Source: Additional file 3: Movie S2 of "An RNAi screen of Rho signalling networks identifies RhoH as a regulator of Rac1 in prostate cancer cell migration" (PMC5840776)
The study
The authors use RNA interference in PC3 cells, a human prostate cancer line, to ask which Rho GTPases and their partner proteins affect cell migration. One of the genes they follow up is RhoH, an atypical Rho GTPase that does not hydrolyse GTP.

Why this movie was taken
It is part of a test of random migration by sparse single cells. The cells here were transfected with siRhoH-1, one of two single siRNAs used to deplete RhoH; companion movies show control siRNA and the second RhoH siRNA. Cells were plated in multiwell dishes 24 h after transfection, and imaging began about 24 h later, at 37 °C with a 10× objective. The 8 min interval matches the experiment in 1% serum without added HGF. It is a single greyscale panel of unlabelled cells in transmitted light (looks like phase contrast), with no fluorescent marker. One frame every 8 min; 136 frames, so about 18 h; no clock printed. Scale bar 20 µm.

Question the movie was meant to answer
How do individual cells treated with this RhoH siRNA move and change shape over time?

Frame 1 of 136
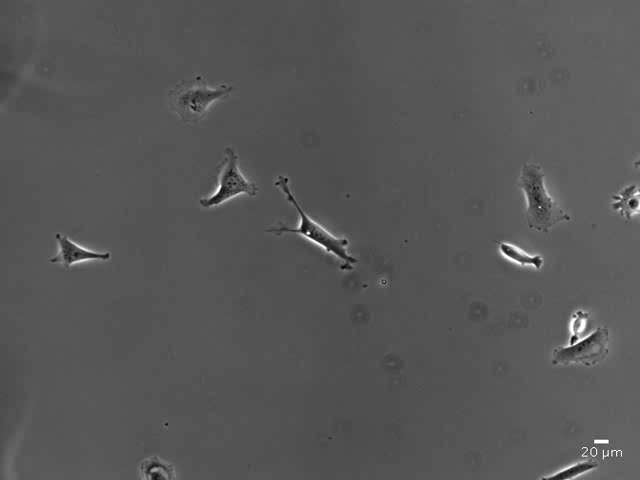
These are PC3 prostate cancer cells, plated sparsely enough that most must move without neighbours to guide them. A crawling cell of this kind pushes its front out by Rac-driven actin polymerisation, grips the substrate through integrin adhesions, and uses RhoA-driven myosin contraction to pull its body forward and release its rear. Random migration depends on keeping one front dominant long enough to travel. RhoH does not hydrolyse GTP, so it is not switched off in the usual way; in blood cells it is controlled by how much is made and by tyrosine phosphorylation, and it restrains Rac1 signalling (PMC2565660). That makes depletion by siRNA a direct test here. Imaging starts about 48 h after transfection, when knockdown should be established, though nothing here reports RhoH levels.

The population begins with very mixed shapes. Some cells are flat with broad, thin margins, and others are triangular. One long cell is drawn out between several branched, blunt-tipped processes, as if competing protrusions were anchored at once. A compact spindle, bright-rimmed because it is thick, ends in a small fan, and a rounded cell bears short radial projections. A small, thick cell touches a spread neighbour. One frame cannot show which ends lead, and without the control none of these shapes can be attributed to RhoH loss.

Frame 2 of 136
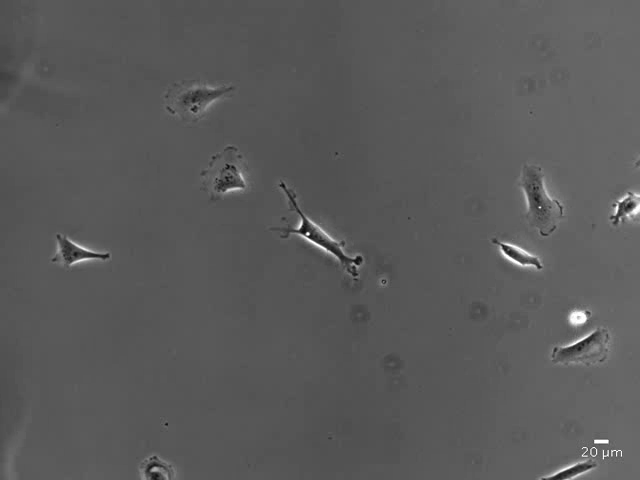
Within 8 min several cells rebuild their edges while hardly moving their bodies, so protrusion and adhesion turn over faster than the cells travel. The triangular cell beside the long branched one changes most: it loses its separate points and spreads a broad, thin lamella from one side, leaving a smooth, concave edge opposite. This is probably a switch to one dominant Rac-driven front, with contraction pulling in the other corners. The spindle does the reverse, narrowing its fan while a blunt tip forms at its other end, so its polarity is unsettled. The large spread cell replaces a pointed process with thick, curved rims, probably ruffles.

The small cell touching a neighbour withdraws its foot and rounds into a bright ball with one stub still out. Loss of adhesion with strong cortical contraction, mitotic rounding or early death could all explain this. The long branched cell remodels its tips but stays stretched between them.

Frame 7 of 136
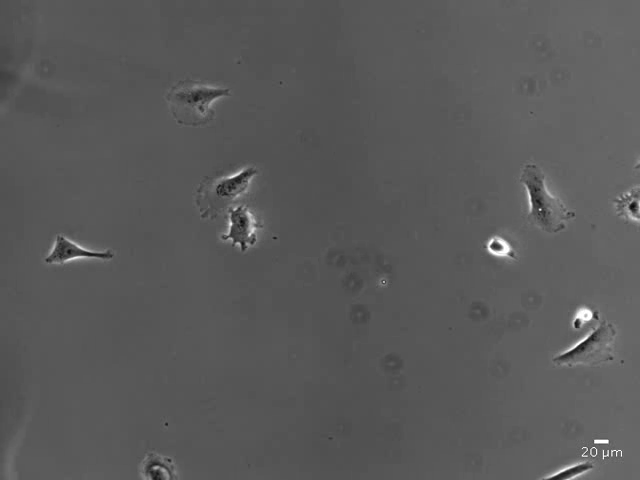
The long branched cell breaks its tug of war by committing to one front. Its short side process first widens into a fan; within the next 8 min its far end lets go and recoils by roughly 110-120 µm. This is probably stored myosin tension released as rear adhesions fail, so persistent grip at the far end, more than weak contraction, had held it in place.

Its new lamella then meets the neighbouring cell. Around contact, that neighbour replaces its outward lamella with one facing the newcomer, then rebuilds a broad one on its other side. By frame 7 the newcomer has withdrawn its fan into a compact body ringed with short projections. Contact inhibition of locomotion could explain this collapse, but one encounter cannot separate it from spontaneous repolarisation.

The spindle shortens and rounds, then extends a tip. The small rounded cell extends stubs again without dividing, which weakens the mitosis and death readings. The left-hand triangular cell holds its shape and merely lengthens.

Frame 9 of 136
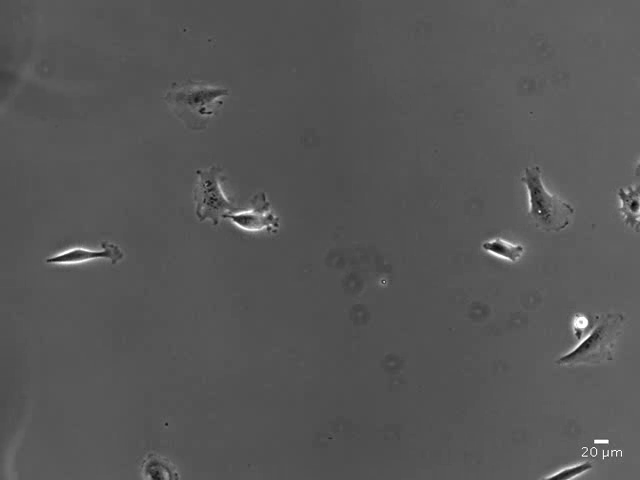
The two cells that met now polarise away from each other, which strengthens the contact inhibition reading, though it is still one encounter. The newcomer first trades its ring of short projections for longer knobbed processes on opposite sides. Within the next 8 min it becomes a thick spindle whose ruffling front points away from its neighbour, while a thin tail still reaches it. The neighbour pulls in its old tail, briefly spreads as a disc, then forms a concave edge toward the newcomer and keeps its lamella on the far side. Probably Rac activity is suppressed and contraction favoured at the contact.

The left-hand triangular cell reorganises without any neighbour touching it. Its broad end collapses to a point before a fan opens at the tip of its narrow process, so contraction of the future rear seems to precede full protrusion at the front. The right-hand spindle re-extends blunt tips at both ends, leaving its polarity unresolved.

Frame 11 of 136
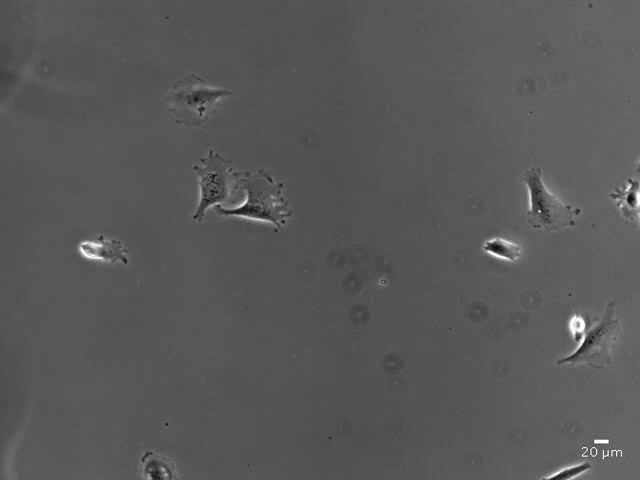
The left-hand cell, now a spindle, completes a crawling step in two phases: it first widens its fan, then within the next 8 min frees its narrow tail. The rear jumps forward by roughly 45 µm while the front gains only about 10 µm, leaving a thick, bright-rimmed rear behind a short lamella. The long branched cell also widened a fan before its far end recoiled, so these cells probably build front grip and tension until the rear adhesions give way.

The newcomer turns its ruffling front into a broad lamella and flattens, but its thin tail stays beside its neighbour. The neighbour reverses the polarity described earlier: its far margin becomes smooth and concave while it spreads a thin sheet toward the newcomer, and the two now meet again at a second site. The mutual repulsion was therefore brief at best, which weakens contact inhibition as a lasting guide for this pair. The compact right-hand spindle barely moves.

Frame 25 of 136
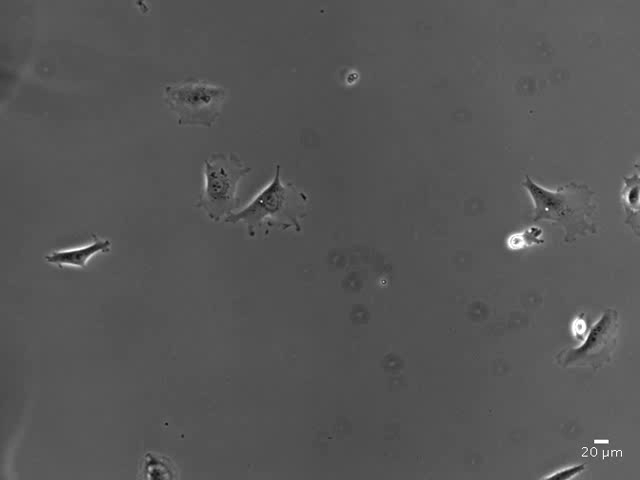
Over nearly two hours these cells keep remodelling their edges but travel little, because no front stays dominant for long. The left-hand spindle shows this best: it draws in its fan, pushes a ruffled process from its former rear, and lets its old front taper to a point. Nearly an hour in, that tapered end recoils about 40 µm within 8 min, so the old front has become a true rear, and the body ends about 35 µm back. By the last frames the recoiled end is already protruding again. Rac activity has probably shifted from one end to the other, with contraction at the old front breaking its adhesions.

The pair pulls apart, overlaps and separates again, and finally touches at a new point. Contact therefore reshapes these cells without dispersing them.

The compact right-hand spindle settles its polarity for now: it extends toward the large cell above it, then its rear contracts into a bright ball behind a ruffled tip, about 30 µm on. That large cell spreads a broad lamella while its body hardly follows, so protrusion outpaces rear release. The small cell elongates, rounds fully and puts out stubs again without dividing, which makes reversible adhesion loss likelier than mitosis or death.

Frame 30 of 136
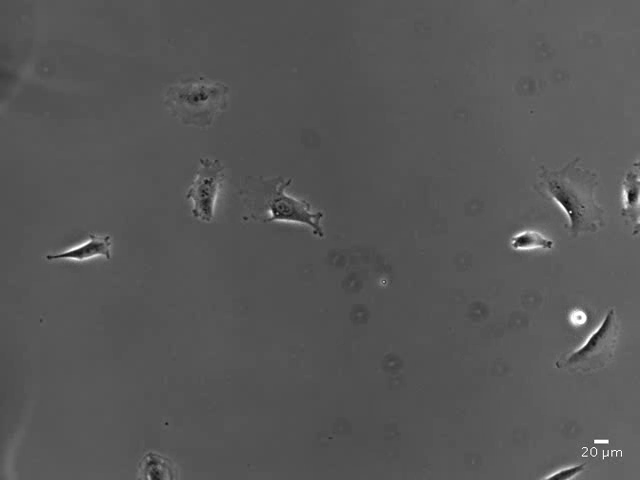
Three cells on the right side of the field show that shape polarity and travel are separate steps. The large cell finally releases its rear: its pointed tail holds for 8 min, then is drawn in by about 30 µm within the next 8, leaving a smooth, concave edge behind a broad lamella. Its body shifts only about 30 µm, and the upper end of that edge soon spreads again. The cell below also becomes a crescent yet stays put. The small cell at its concave side keeps its foot attached until the last 8 min, then rounds completely and separates, so adhesion loss remains the likeliest reading.

In the left-of-centre pair, the right-hand cell breaks contact as its tail recoils, collapses into a compact body with short projections, then respreads a thin sheet back toward its partner. Probably myosin contraction briefly overrides Rac-driven protrusion. The partner meanwhile narrows and turns a smooth edge to the gap, so only one cell repolarises away. The left-hand spindle broadens one end and tapers the other without advancing.

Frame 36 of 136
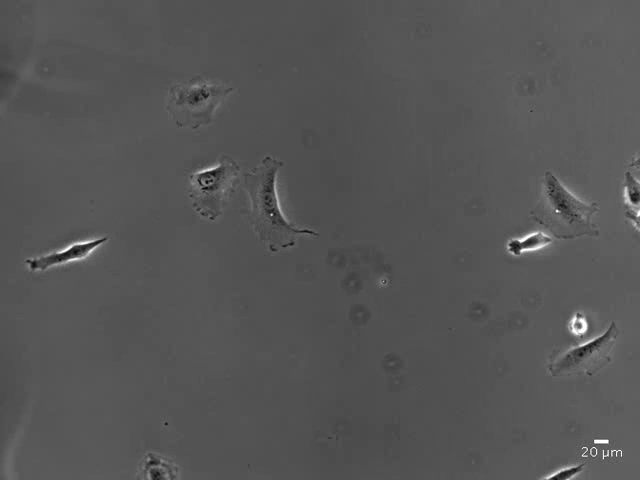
Three cells reverse polarity in under an hour, turning former rears into fronts, so a rear here is not a lasting state. The large right-hand cell first spreads its concave edge into thin sheet, stays briefly unpolarised with margins on all sides, then in the last 8 min pulls its old front into a smooth, concave edge. The left-hand spindle likewise fans out its narrow tip before its broad end tapers; that front gains nearly 30 µm while the rear tip stays anchored. Probably Rac activity builds at the new front before myosin contraction consolidates the new rear.

The compact spindle forms a ruffled tip away from the large cell as that cell's lamella reaches it. The tip appears around contact, so avoidance is possible but unproven.

In the pair, the newcomer draws out a thin tail, anchored until its tip slips about 20 µm in the last 8 min, and spreads toward its partner, which contracts and then respreads facing it. Their opposed lamellae argue against lasting mutual repulsion. The small cell again puts out stubs without dividing.

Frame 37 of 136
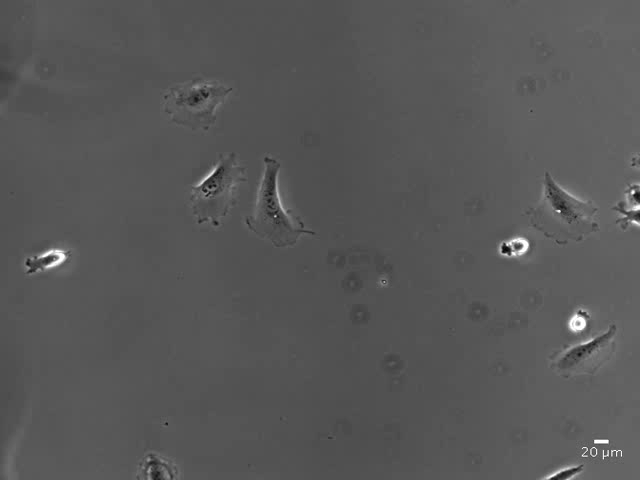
The left-hand spindle now releases the rear it had kept anchored, finishing the step begun by its new front. Within 8 min its tapered end recoils by roughly 60 µm while the opposite front holds its position, leaving a thick, bright-rimmed body with a few fine projections at the back. Probably stored myosin tension outlasted the rear adhesions. This is its third such release; it follows the same direction as the second and opposes the first, so detachment can still be fast after RhoH siRNA even though direction does not persist.

The compact spindle does the same on a smaller scale: its rear withdraws about 30 µm and clears the large cell, while its ruffled tip gains only about 10 µm. The separation fits avoidance but also an ordinary contractile step.

In the pair, both cells draw in their facing margins, the newcomer smoothing its upper side and its partner leaving short spikes. The gap widens, though the tip of the newcomer's tail hardly moves as lamella begins to fill in around its base, so mutual retraction has returned without either body moving far.

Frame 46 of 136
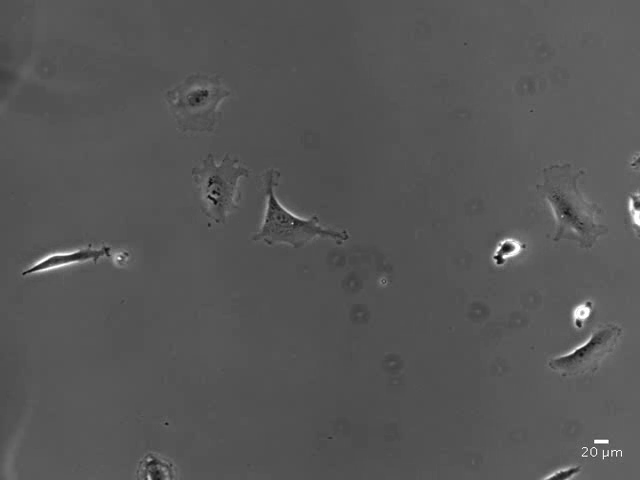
The left-hand spindle reverses front and rear again, turning the end that recoiled into a protruding tip. That tip advances about 50 µm while the opposite end stays gripped and tapers from a broad foot to a point, so the cell roughly doubles in length without yet travelling. Tension is probably building for another rear release. A small round body drifts up to the tip only after the extension is under way, too fast to be crawling, so it cannot have started the reversal.

The large right-hand cell also reverses again, spreading over its concave edge before drawing in the side facing the compact cell. That compact cell moves its tip toward the large cell, then away within 8 min, which still leaves avoidance unproven.

In the pair, the partner reaches across, touches the newcomer and withdraws. The newcomer does not let its tail go: within about 16 min a lamella with dark, probably ruffling edges spreads along it from the base and swallows it. One corner of that sheet is then drawn out into a knob-tipped process that reaches about 50 µm beyond the old tail tip, so new protrusion replaces a rear that had stayed attached. The small cell cycles repeatedly between rounding and stubs without dividing.

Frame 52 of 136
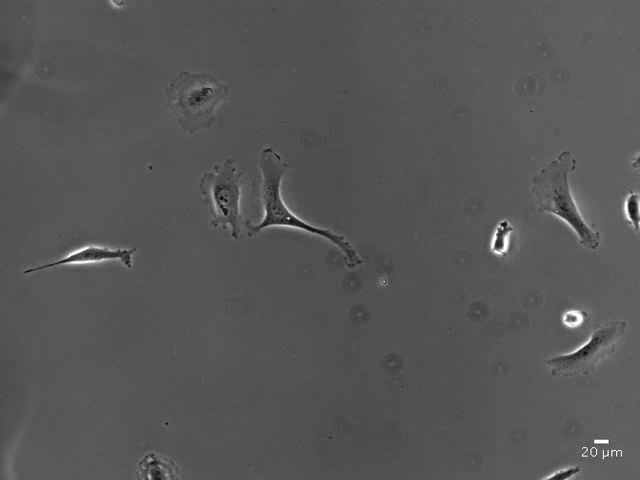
The left-hand spindle advances its body before freeing its rear. Its tip gains about 35 µm and forks into a small fan, and the thick cell body slides roughly as far behind it, while the anchored end is drawn into a long, thin tail. Contraction is probably pulling cytoplasm forward while old adhesions still hold. The round body drifts away without spreading, yet the same front keeps advancing, further evidence that it was not the guiding cue.

In the pair, the partner spreads a broad lamella onto the newcomer, then within about 16 min of the fullest overlap withdraws it and respreads on its far side. The newcomer meanwhile extends its new knob-tipped process another 40 µm or so and widens its opposite arm, so competing fronts stretch it again.

The large right-hand cell first elongates, then makes a smooth, concave edge away from the compact cell and fans out on the other flank, another reversal. The compact cell moves its tip from end to end but barely travels. The small cell still does not divide.

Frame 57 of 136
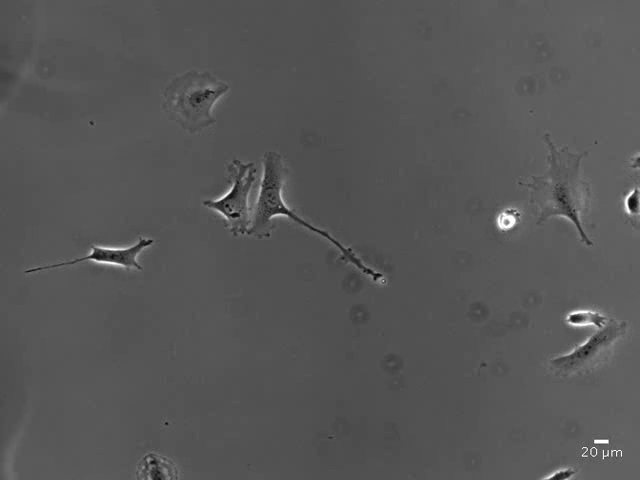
The solitary disc-shaped cell above the pair breaks symmetry without touching a neighbour: in the last 8-16 min it draws one side into a smooth, concave edge and keeps a broad lamella opposite. Its rear therefore forms by local retraction, probably through myosin contraction, while the remaining margin stays spread.

The left-hand spindle's front splits into two prongs. The longer gains about 25 µm as the thick body follows, while the tail stays anchored and stretches.

In the pair, the newcomer pushes its long process out about 40 µm on a thinning shaft while widening its body toward its partner. That partner narrows, compacts, then respreads into contact, so retraction again fails to separate them.

The large right-hand cell spreads over its concave edge, its lamella breaks into several points and its lower end tapers. The compact cell rounds with short knobs. The small cell does the opposite, re-extending a fingered foot to the crescent cell it left, which supports reversible adhesion loss.

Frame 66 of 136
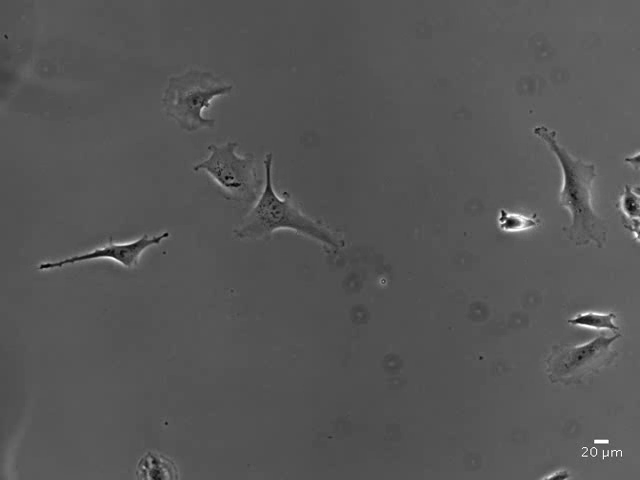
The pair separates further than before because the partner's body now moves, not only its margins. It first narrows and draws its lower end in, then respreads on the side away from the newcomer; its nucleus shifts about 40 µm, although one edge still touches. That is contact-inhibition-like, but this pair has reversed before. The newcomer abandons its long process in steps, without one large recoil: the tip withdraws about 65 µm over some 40 min, with most of the loss in two slips of roughly 28 and 22 µm, each within 8 min and separated by a near-pause, and then it stays put. Meanwhile the shaft widens from its base into a lamella. Its adhesions probably failed in groups under tension, so a single rear can slip, catch and slip again.

The left-hand spindle creeps instead, its front gaining about 20 µm while its tail shortens by a similar amount and thickens. The large right-hand cell smooths its edge facing the compact cell, then fans out its tapered lower end in the last 8-24 min, another reversal. The disc-shaped cell deepens its concave rear yet barely travels. The small cell flattens into a spindle without rounding again, which suggests its adhesion is becoming firmer.

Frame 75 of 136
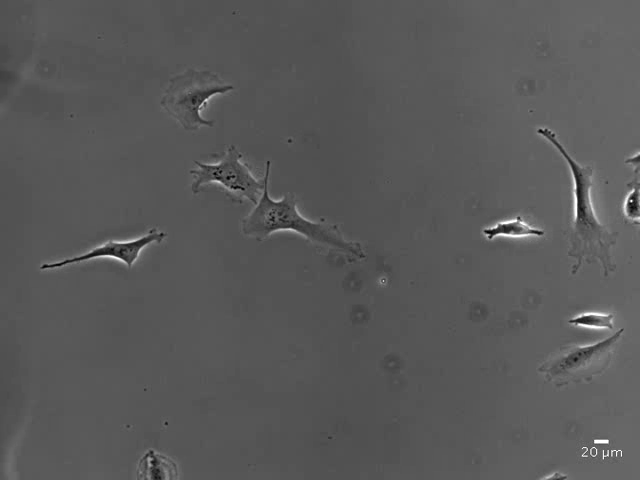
The large right-hand cell now keeps one front dominant for over an hour, the longest stable polarity it has shown since it began reversing. Its lower lamella advances about 40 µm and breaks into fingers, probably where adhesions hold some points while the edge between them retracts. The upper tip stays anchored, so the middle narrows into a taut, bright-rimmed shaft. The cell is stretching more than travelling, and is probably storing tension for a rear release.

The pair stays apart for only about half an hour: the partner draws in its facing margin, then reaches back and overlaps the newcomer. The newcomer's far arm still gains about 30 µm.

The compact cell lengthens with blunt tips at both ends. The small cell loses contact with the crescent cell yet stays elongated, which supports firmer adhesion. The left-hand spindle stalls, and the disc-shaped cell keeps its concave rear without moving, so stable polarity alone does not produce travel.

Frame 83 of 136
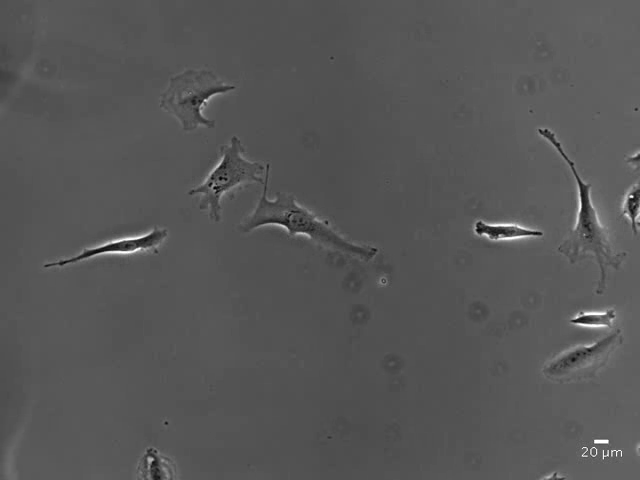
The large right-hand cell moves its body before its rear lets go, as the left-hand spindle did earlier. Its upper tip stays anchored, while the shaft behind the body thins to a thread and the thick region slides about 25 µm toward the lower front. That front merges its fingers into one leading process about 25 µm farther on, with lamella on both sides. Myosin is probably pulling cytoplasm forward while old adhesions hold; the predicted recoil has not happened.

In the pair, the partner withdraws, reaches back, then within 8 min collapses into a compact disc with short spikes. Over the next 16-24 min it respreads as a star that meets the newcomer's thin process. The newcomer's nucleus meanwhile shifts about 20 µm away behind its extending arm.

The compact cell resolves its two blunt tips into one knobbed, probably ruffling front pointing away from the large cell, without contact this time. The left-hand spindle loses its side point in the last 8 min, streamlining without advancing. The disc-shaped cell is unchanged.

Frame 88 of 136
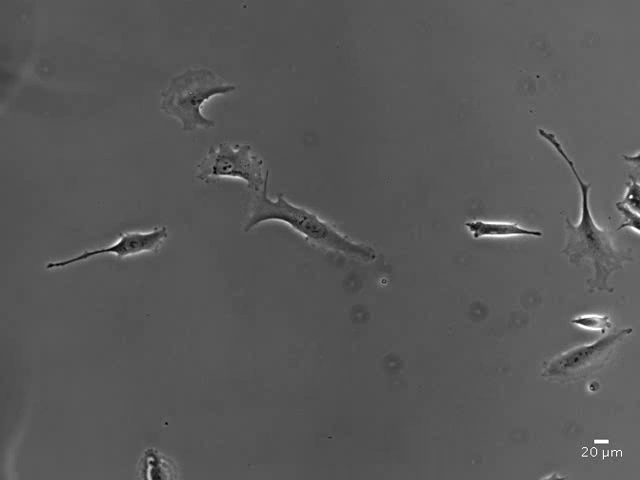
The newcomer now moves its body, not its front: its nucleus slides about 25 µm away from its partner in 40 min while its leading tip gains nothing and its forked rear stays anchored. Myosin is probably pulling cytoplasm toward a front that already grips.

The partner gains a clear front and rear, but only after losing its earlier shape. Within about 16 min it draws in its star-like arms, compacts and loses contact. It then respreads unevenly and in the last 8 min makes a smooth lower edge and a lobed margin toward the disc-shaped cell. Its nucleus shifts about 20 µm that way, while one corner again meets the newcomer's thin process. Contraction probably clears competing protrusions before one side dominates, and the renewed contact argues against simple repulsion.

The large right-hand cell fills in the web around its leading process without gaining ground. Its upper tip still holds, so front adhesion is strengthening without the predicted recoil. The left-hand spindle likewise stalls, gathering and flattening its body at the front while its tail thins but stays anchored.

The compact cell's knobbed front gains about 13 µm without rear release, so it only lengthens. The small cell shortens and brightens before putting stubs toward the crescent cell again, which weakens my firmer-adhesion reading.

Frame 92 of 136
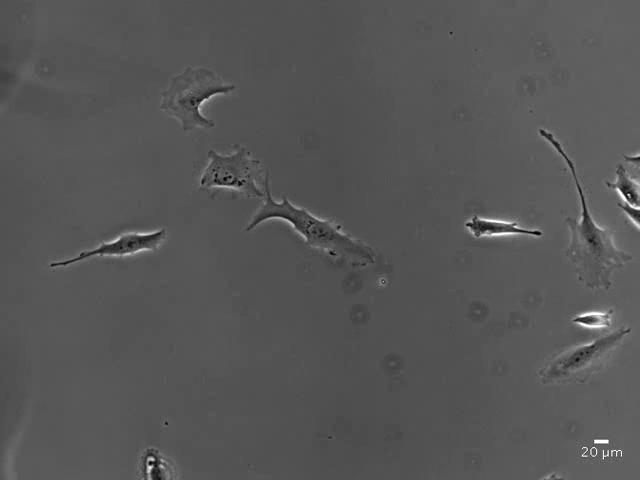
Over these 32 min most cells spend their activity rebuilding fronts, and no anchored rear lets go. The newcomer is the exception in part: its nucleus keeps sliding, about 12 µm farther from its partner, and only then does its narrow far arm become a broad lamella with dark, probably ruffling edges, mostly in the last 8 min, while the tip gains almost no ground. The body was therefore advancing before the front widened, so Rac-driven spreading probably follows the cytoplasm delivered there as much as it leads it.

Its partner loses the direction I read earlier: the margin facing the disc-shaped cell stalls, one flank draws into a smooth edge, and its smooth lower edge slips back about 15 µm and grows a thin fringe. The pair still touches.

The large right-hand cell keeps filling the web around its leading process while the base of its shaft thins, so cytoplasm is still draining forward, but its upper tip holds. The compact cell splays knobs at its front without advancing. The small cell withdraws its stub toward the crescent cell within 8 min, so that probe did not become adhesion. The left-hand spindle and disc-shaped cell barely change.

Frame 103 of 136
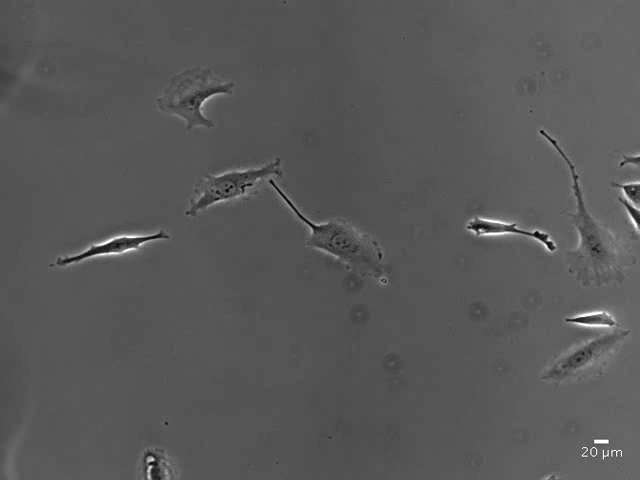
The newcomer keeps travelling behind its widened front, and now its rear begins to give way. Its nucleus shifts about 40 µm away from its partner in 88 min, close to its pace before the front widened, while the leading edge gains only 20-30 µm; the broad front has supported the advance without visibly speeding it. Behind it, the broad forked rear first thins to a shaft, then loses its lower corner around midway, leaving one straight, thin tail still anchored beside the partner. Myosin is probably pulling cytoplasm forward as rear adhesions fail one by one. The partner draws out arms, respreads and becomes a spindle, with its nucleus nearly in place. Its arm and the newcomer's tail lose visible contact late in the interval.

The compact cell restarts its tail: knobs, probably ruffles or blebs, appear at its tip, which bends and gains about 25 µm in the first 40 min, then stalls short of the large cell. Its old front stays put, so two ends compete again. The left-hand spindle narrows its front and thickens its tail as its body slips back 15-20 µm, probably starting another reversal.

The small cell briefly touches the crescent cell and retracts within 16 min. The large cell's upper tip still holds.

